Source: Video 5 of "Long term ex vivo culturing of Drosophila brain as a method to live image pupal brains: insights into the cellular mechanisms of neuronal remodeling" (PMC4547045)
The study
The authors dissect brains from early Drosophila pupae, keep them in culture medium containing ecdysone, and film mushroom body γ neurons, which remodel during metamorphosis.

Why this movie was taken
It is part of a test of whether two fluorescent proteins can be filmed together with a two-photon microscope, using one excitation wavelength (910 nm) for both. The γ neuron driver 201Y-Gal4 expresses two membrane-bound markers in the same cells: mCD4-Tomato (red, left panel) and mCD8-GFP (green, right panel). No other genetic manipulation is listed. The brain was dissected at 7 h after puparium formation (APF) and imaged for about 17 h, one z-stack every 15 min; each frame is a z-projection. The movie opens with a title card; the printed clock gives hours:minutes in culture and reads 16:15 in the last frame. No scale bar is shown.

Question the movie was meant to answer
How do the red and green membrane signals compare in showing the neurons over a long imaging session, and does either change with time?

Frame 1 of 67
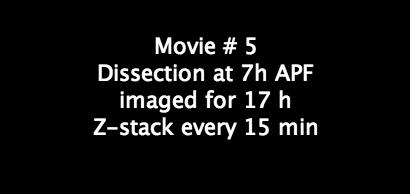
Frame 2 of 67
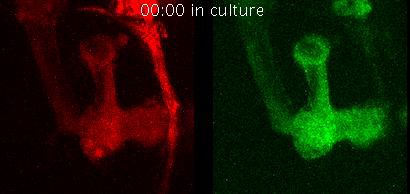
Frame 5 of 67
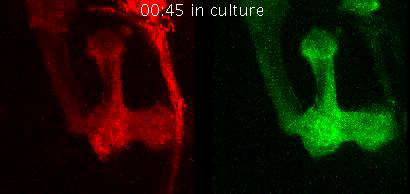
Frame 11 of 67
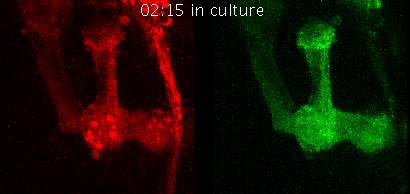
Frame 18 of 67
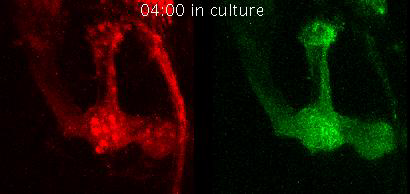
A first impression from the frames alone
Tomato-only compartments spread from one edge of the spared heel before the pruned branches visibly thin. Seen: round mCD4-Tomato spots without matching mCD8-GFP sit at the lower heel edge in the first image frame. They fill the heel by about 2 h, appear in the medial tip from about 1:30 and form coarse clumps at the dorsal tip around 3 h, while the GFP outline of the heel stays smooth. Known: GFP is quenched in acidic lysosomes, where many red proteins survive. Inference: membrane turnover may start at a local site and precede axon breakup, in a region that is not itself removed. This could be endocytosis inside γ neurons, or glia sampling the surface of living axons. The ordered spread could also reflect depth in the tissue, damage from dissection, or Tomato aggregation.

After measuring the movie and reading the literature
Red-only blobs appear early in remodeling neurons
In one cultured fly brain, blobs of a red membrane marker with no green counterpart appear in a spared part of remodeling axons, the first four at its lower edge; the paper already reports such blobs as a fault of this red marker, and what they are is untested.

What cannot be tested comes first. No file here has an acidity dye, a glial label, or CD4-Tomato with pruning blocked, so the cause of these blobs is open. The spatial order rests on one brain.

Mushroom body γ neurons lose their dorsal and medial branches in the early pupa, while the axon up to the branch point (here the heel) survives. These neurons carry both CD4-Tomato and CD8-GFP, so a place bright in red alone is one where the two proteins have parted.

Such places are real. Following spots over the first 4 h, 9 of 10 heel tracks and 5 of 5 medial-tip tracks lack a matching green spot, while the same contrast test finds matches in Movie 6. The first 4 of 4 heel tracks start low in the heel, but a fifth is in the upper heel by 0:30, and 2 of the later 6 start low. That is a tendency (p about 0.07), not a proven spreading front. The starting edge is also poor in GFP from the first image. In the medial tip 1 of 5 tracks starts at 1:00, the rest at 2:45 or later. The dorsal tip is granular in both colours throughout.

'Before the branches thin' survives for width, which holds until about 4:15, and nearly for Tomato (neck -11%, stalk +1% between 0:30 and 2:30). GFP falls in the same cross-sections by 32% and 23%, against 12% in the heel. This may be GFP quenching or loss in the branches too; it weakens the idea that change is confined to the heel.

The paper already reports the puncta, considers incomplete degradation and thinks it unlikely. I put degradative compartments at about 50% and Tomato aggregates at 35%: green is neutral at the spots, which both allow. The authors' comparison with mCD8-RFP is weak, since that red panel follows green closely, though true co-labelling would look alike. Astrocytes are in the lobes at this age and engulf Tomato-labelled fragments, but clear engulfment was seen at the dorsal tip, not the peduncle (PMC3897647), so published work does not predict an early heel. Figure 5B, apparently a second brain, also ends with a punctate heel but does not start at the lower edge.

Conclusion: real red-only puncta, already in the source paper. What remains new is a start place seen in one of two brains, with no tested mechanism. Optical sections of several brains with an acidity dye and a glial label, with and without blocked pruning, would decide.

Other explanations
1. Tomato aggregation or a tether/Tomato handling fault in γ neurons: 35%. For: authors saw puncta with CD4-Tomato and Myr-RFP but not mCD8-RFP; neutral green at spots; red proteins that aggregate in neurons are known (PMC9278655 abstract). Against: specks outside the lobes later; GFP loss in branches is not explained by it. Untested: pH, fluorophore swap.
2. Place and order set by depth, settling or dissection: about 50% as cause of the lower-edge start only (compatible with any cause of the spots). For: GFP-dim edge from frame 2; supplement warns of z movement in the first hours; Fig. 5B does not start there; order p about 0.07. Against: tracked xy drift ≤4 px, five heel tracks last 13-17 frames or detections. z cannot be checked in a projection.
3. First reader's local membrane turnover in the spared heel preceding axon breakup, a subset of degradation: 8%. For: widths and branch Tomato hold until about frame 19. Against: branch GFP falls over the same interval; fragmentation is detectable from about 6 h APF; one brain.
4. Misalignment, compression or red-only tissue in the projection: <5% for the heel spots; higher at the medial tip's upper edge, beside the bright red strand. Remaining about 10%: none of these.

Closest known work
PMC4547045 (opened): nearest; same movie, same puncta, same degradation idea. Left as new: only that GFP contrast is absent at 9 of 10 tracked heel spots, that the first 4 of 4 start low in the heel, and that branch GFP falls while Tomato is kept, all in one brain.
PMC3897647 (opened): astrocytes infiltrate the lobes at 6 h APF and engulf mtdTomato-labelled γ fragments at the dorsal tip; peduncle infiltrated without clear engulfment. Same stage and process; differs in fixed tissue and lobe-first order.
PMC7988174 (opened): Orion draws glia into the γ bundle by 6 h APF; debris scored at both lobe tips and around the heel. Fixed, no pH-sensitive pair.
PMC12864445 (opened, keyword search only: no match for heel, peduncle, lysosome, live imaging).
PMC6126864 (abstract only): endo-lysosomal degradation of Neuroglian in ddaC dendrite pruning; other cell type.
PMC10085801, PMC9278655, PMC11864615 (abstracts only): lysosomal accumulation of red proteins, aggregating red proteins, tandem reporters. Han et al. 2014 searched for, not found.

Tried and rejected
My earlier reading that loss of the branches is clearly under way while the heel fills: narrowed, because branch Tomato does not fall with GFP and the fixed-box values are not monotonic. Pooled detections as independent spots: replaced by tracks. Texture correlation per region: too sensitive to mask edges. Dorsal-tip timing: granular in both channels from the start. Claim that Movie 5 never has matching green spots: later green contrast at red spots is positive (heel 0.15, medial tip 0.38). Green spots tested in reverse show no red (0.31 vs -0.06, n=101 detections): single-channel green grain, probably noise, also counts as 'unmatched', so lack of a match alone is weak evidence; the red spots differ by lasting many frames. GFP-only movies for a lower-heel start: too noisy. EcR-DN Movie 4: heel GFP smoother (punctate fraction 0-0.04 vs 0.02-0.12 in Movies 3 and 6), but one brain, no Tomato, different view.

